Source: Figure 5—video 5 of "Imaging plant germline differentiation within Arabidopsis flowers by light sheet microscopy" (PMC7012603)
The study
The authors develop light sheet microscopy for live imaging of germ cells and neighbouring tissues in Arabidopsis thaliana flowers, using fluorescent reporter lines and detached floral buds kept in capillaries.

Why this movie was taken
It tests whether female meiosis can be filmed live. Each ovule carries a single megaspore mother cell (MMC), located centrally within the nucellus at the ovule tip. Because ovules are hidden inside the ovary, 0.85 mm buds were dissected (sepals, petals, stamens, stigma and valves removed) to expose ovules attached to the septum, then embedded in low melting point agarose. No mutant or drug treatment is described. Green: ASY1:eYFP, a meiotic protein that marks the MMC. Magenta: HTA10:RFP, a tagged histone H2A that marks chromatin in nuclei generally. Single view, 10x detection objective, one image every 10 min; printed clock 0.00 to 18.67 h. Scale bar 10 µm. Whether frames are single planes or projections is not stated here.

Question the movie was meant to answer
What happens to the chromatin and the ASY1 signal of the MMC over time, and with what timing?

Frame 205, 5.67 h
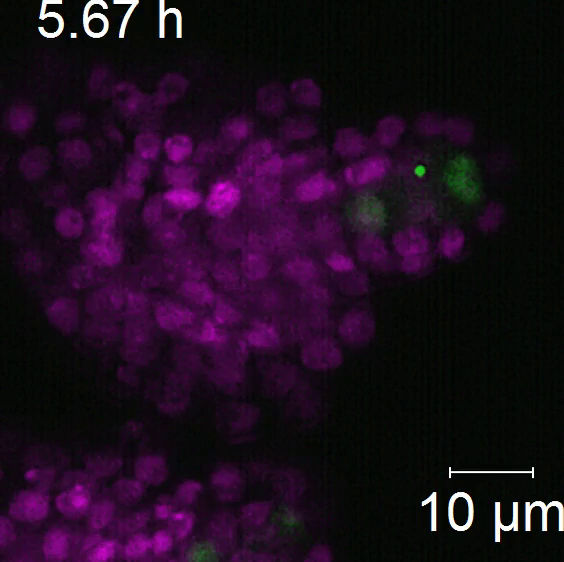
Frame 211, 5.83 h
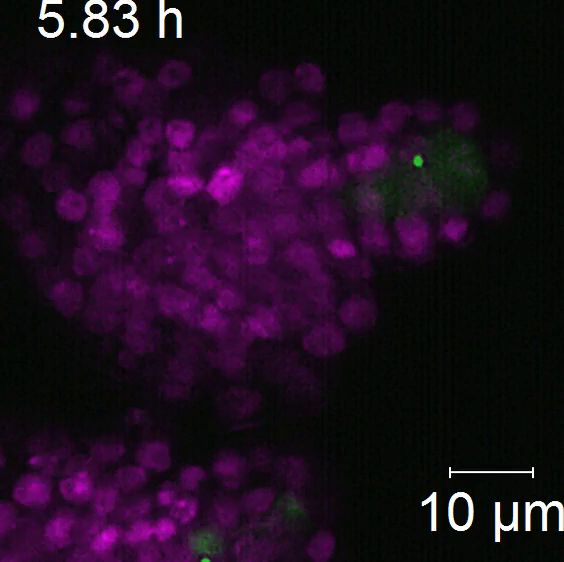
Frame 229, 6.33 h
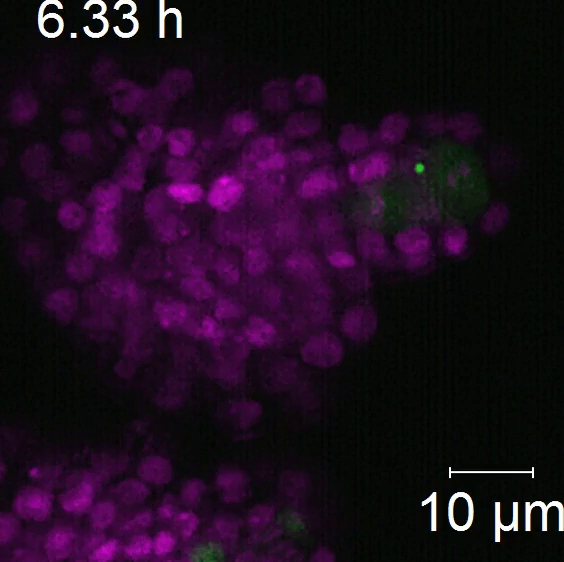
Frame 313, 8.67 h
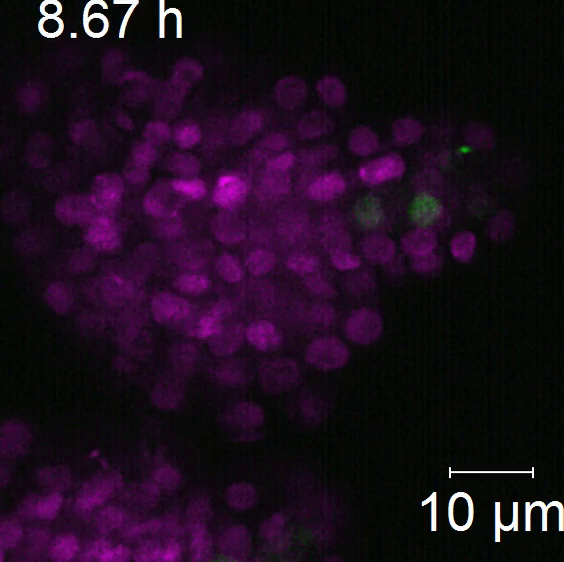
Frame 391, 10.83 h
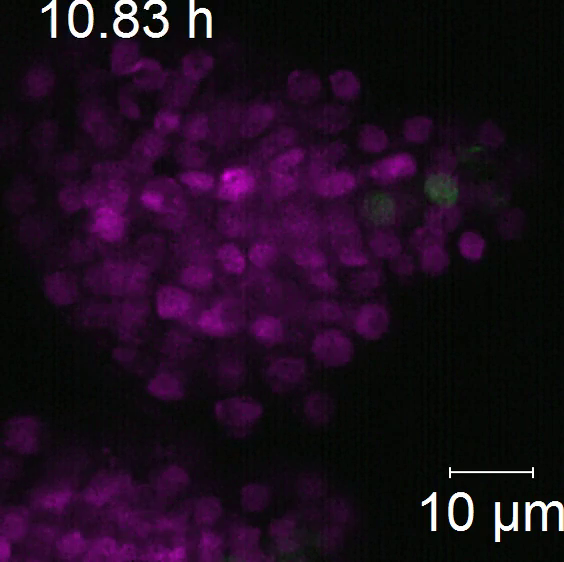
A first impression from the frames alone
Micropylar megaspores lose ASY1 abruptly and selectively within an hour or so of forming. Seen: both micropylar nuclei lose nearly all ASY1 between 8.00 and 8.33 h, while the chalazal two do not dim. The cytoplasmic ASY1 aggregate beside the lost pair dims in the same step. In the neighbour, two ASY1 bodies disappear at about 2.0 and 3.0-3.17 h while chalazal ASY1 remains. Established: in Arabidopsis usually only the chalazal-most megaspore survives. Inference: simultaneous loss from nuclear and cytoplasmic pools fits rupture or acidification quenching YFP better than a nucleus-only turnover programme. That would give a live, roughly 20-minute marker of very early megaspore failure. The pair fails together in one ovule and about an hour apart in the other, so death may be triggered cell by cell rather than by one tissue-wide signal.

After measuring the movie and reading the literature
Outer megaspores go dark while inner ones persist
In one living Arabidopsis ovule, and less completely seen in its neighbour, the outermost young spores lose about four fifths of their yellow fluorescence in 10 to 20 minutes while the inner ones stay lit for hours, which is probably, but not provably, the moment when doomed spores start to fail.

Nothing in this movie reports viability, pH or cell membranes, and only two ovules are in view, one cropped. That the cells die, and how the signal is lost, is therefore inference. The loss itself is real.

Female meiosis in Arabidopsis makes four megaspores, of which normally only the innermost (chalazal) survives. In the main ovule four ASY1-positive nuclei re-form from about 7.0 h. Between 8.00 and 8.33 h both outer (micropylar) nuclei fall to about a fifth of their signal; neither chalazal nucleus does. In 98 twenty-minute windows the chalazal nuclei never fall below 0.73 of their level; they fade over hours, mostly after 12 h. The cytoplasm around the outer pair falls to about a quarter. A difference image shows the loss filling one compartment with a straight inner edge and no matching red change. Drift, bleaching and display scaling do not explain it, and a focus shift is very unlikely.

The neighbour repeats the abruptness. Its tip body and cytoplasm lose about 80% in one interval, and a second nucleus follows about an hour later with its histone signal unchanged. Cropping hides whether that nucleus is the micropylar sister. The first reader's cell-by-cell trigger is thus unproven. So is my alternative, that the main pair share one cytoplasm, which rests on one ovule and on fixed ovules with little or no callose plate there; the neighbour may contradict it.

Nuclei and cytoplasm keeping the same fraction (0.19 to 0.27), with nuclear shapes left behind, suits quenching of acid-sensitive eYFP. Dying root cap cells acidify within minutes and keep their protein inside. One measurement goes against this: the aggregate shrinks but keeps a high peak, 203 to 166 and back to 188, more like a solid remnant left when soluble protein is lost or degraded. It appears clipped beforehand, so it cannot decide. Proteolysis in a living cell, leakage, or death provoked by dissection or light remain open. Another YFP fusion is strong in degenerating megaspores, so loss of YFP is no universal marker of failure.

The paper does not report it. Its text gives the two divisions and ASY1 lasting up to 8 h, and Figure 5E stops with all four nuclei lit. Outer megaspore degeneration is old knowledge. New here, from two ovules, are the speed and timing of the loss and the hours by which the inner pair outlast it.

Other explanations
1. Fast regulated degradation of ASY1 in living cells (about 20%). For: ASY1 is a meiotic protein; red is kept; a dense aggregate could resist or shrink slowly, as seen. Against: chalazal sisters keep ASY1 for hours; cytoplasm falls with the nucleus.
2. Membrane rupture and leakage (about 15%). For: soluble pools vanish while the aggregate partly remains and bound histone signal is kept. Against: no halo outside (7.7-9.0 throughout); root cap corpses retain protein.
3. Death caused by dissection or light rather than the normal programme (about 25% as cause; compatible with the best reading). For: exposed tips, repeated illumination. Against: meiosis had just finished normally and the nearby epidermal nuclei persist. Not excluded.
4. Focus, drift, bleaching or display change (about 3%). Against: two separated nuclei and their cytoplasm would have to leave while adjoining nuclei stay; no coherent red change; drift under 1 px at the event; chalazal nuclei unchanged. Only some layers are projected, so depth is not fully checked.

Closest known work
Nearest: PMC5858843 (opened). Fixed wild-type ovules: the chalazal megaspore survives, degenerating nuclei are small or not visible, little or no callose plate in the micropylar half. Same fate pattern; no live timing. It also speaks against a general rule: ICK4-YFP is strong in degenerating megaspores.
PMC7615778 (opened): live root cap death with acidification and nuclear leakage over minutes. Same kind of event, another cell type.
PMC7012603 (source, passages read): same movie, loss not mentioned.
PMC8625819 (opened): callose marks degenerating micropylar megaspores; static.
PMC8724559 (opened): live meiosis review; passages read do not report megaspore loss.
PMC7787667 (opened): ovule atlas; one product survives.
Abstracts only: PMC11383837, PMC6514081, PMC5756285.
What is left as new: the 10-20 min speed, the timing after nuclear re-formation, and the sparing of the chalazal pair for hours, in 2 ovules. Ten searches of openly licensed papers found no time-lapse of it.

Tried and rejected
Fixed or edge-limited tracking made C1 seem to fade from 9.0 h; re-tracking showed it had moved and stayed bright to about 12 h. Aggregate as a quantitative pool: rejected, since it appears clipped before the loss and keeps a high peak after. Its larger-window integral also picked up C1. Histone loss as a death sign: none found at the event; M1 red contrast fades about an hour later but is too weak to rely on. Chalazal cytoplasm kept only 0.78, not 1.0, so the cytoplasmic control is noisy. Cell-by-cell triggering from the neighbour: not secure, as the second body may be a micropylar sister or the third megaspore. Male ASY1 movies as controls: unsuitable.

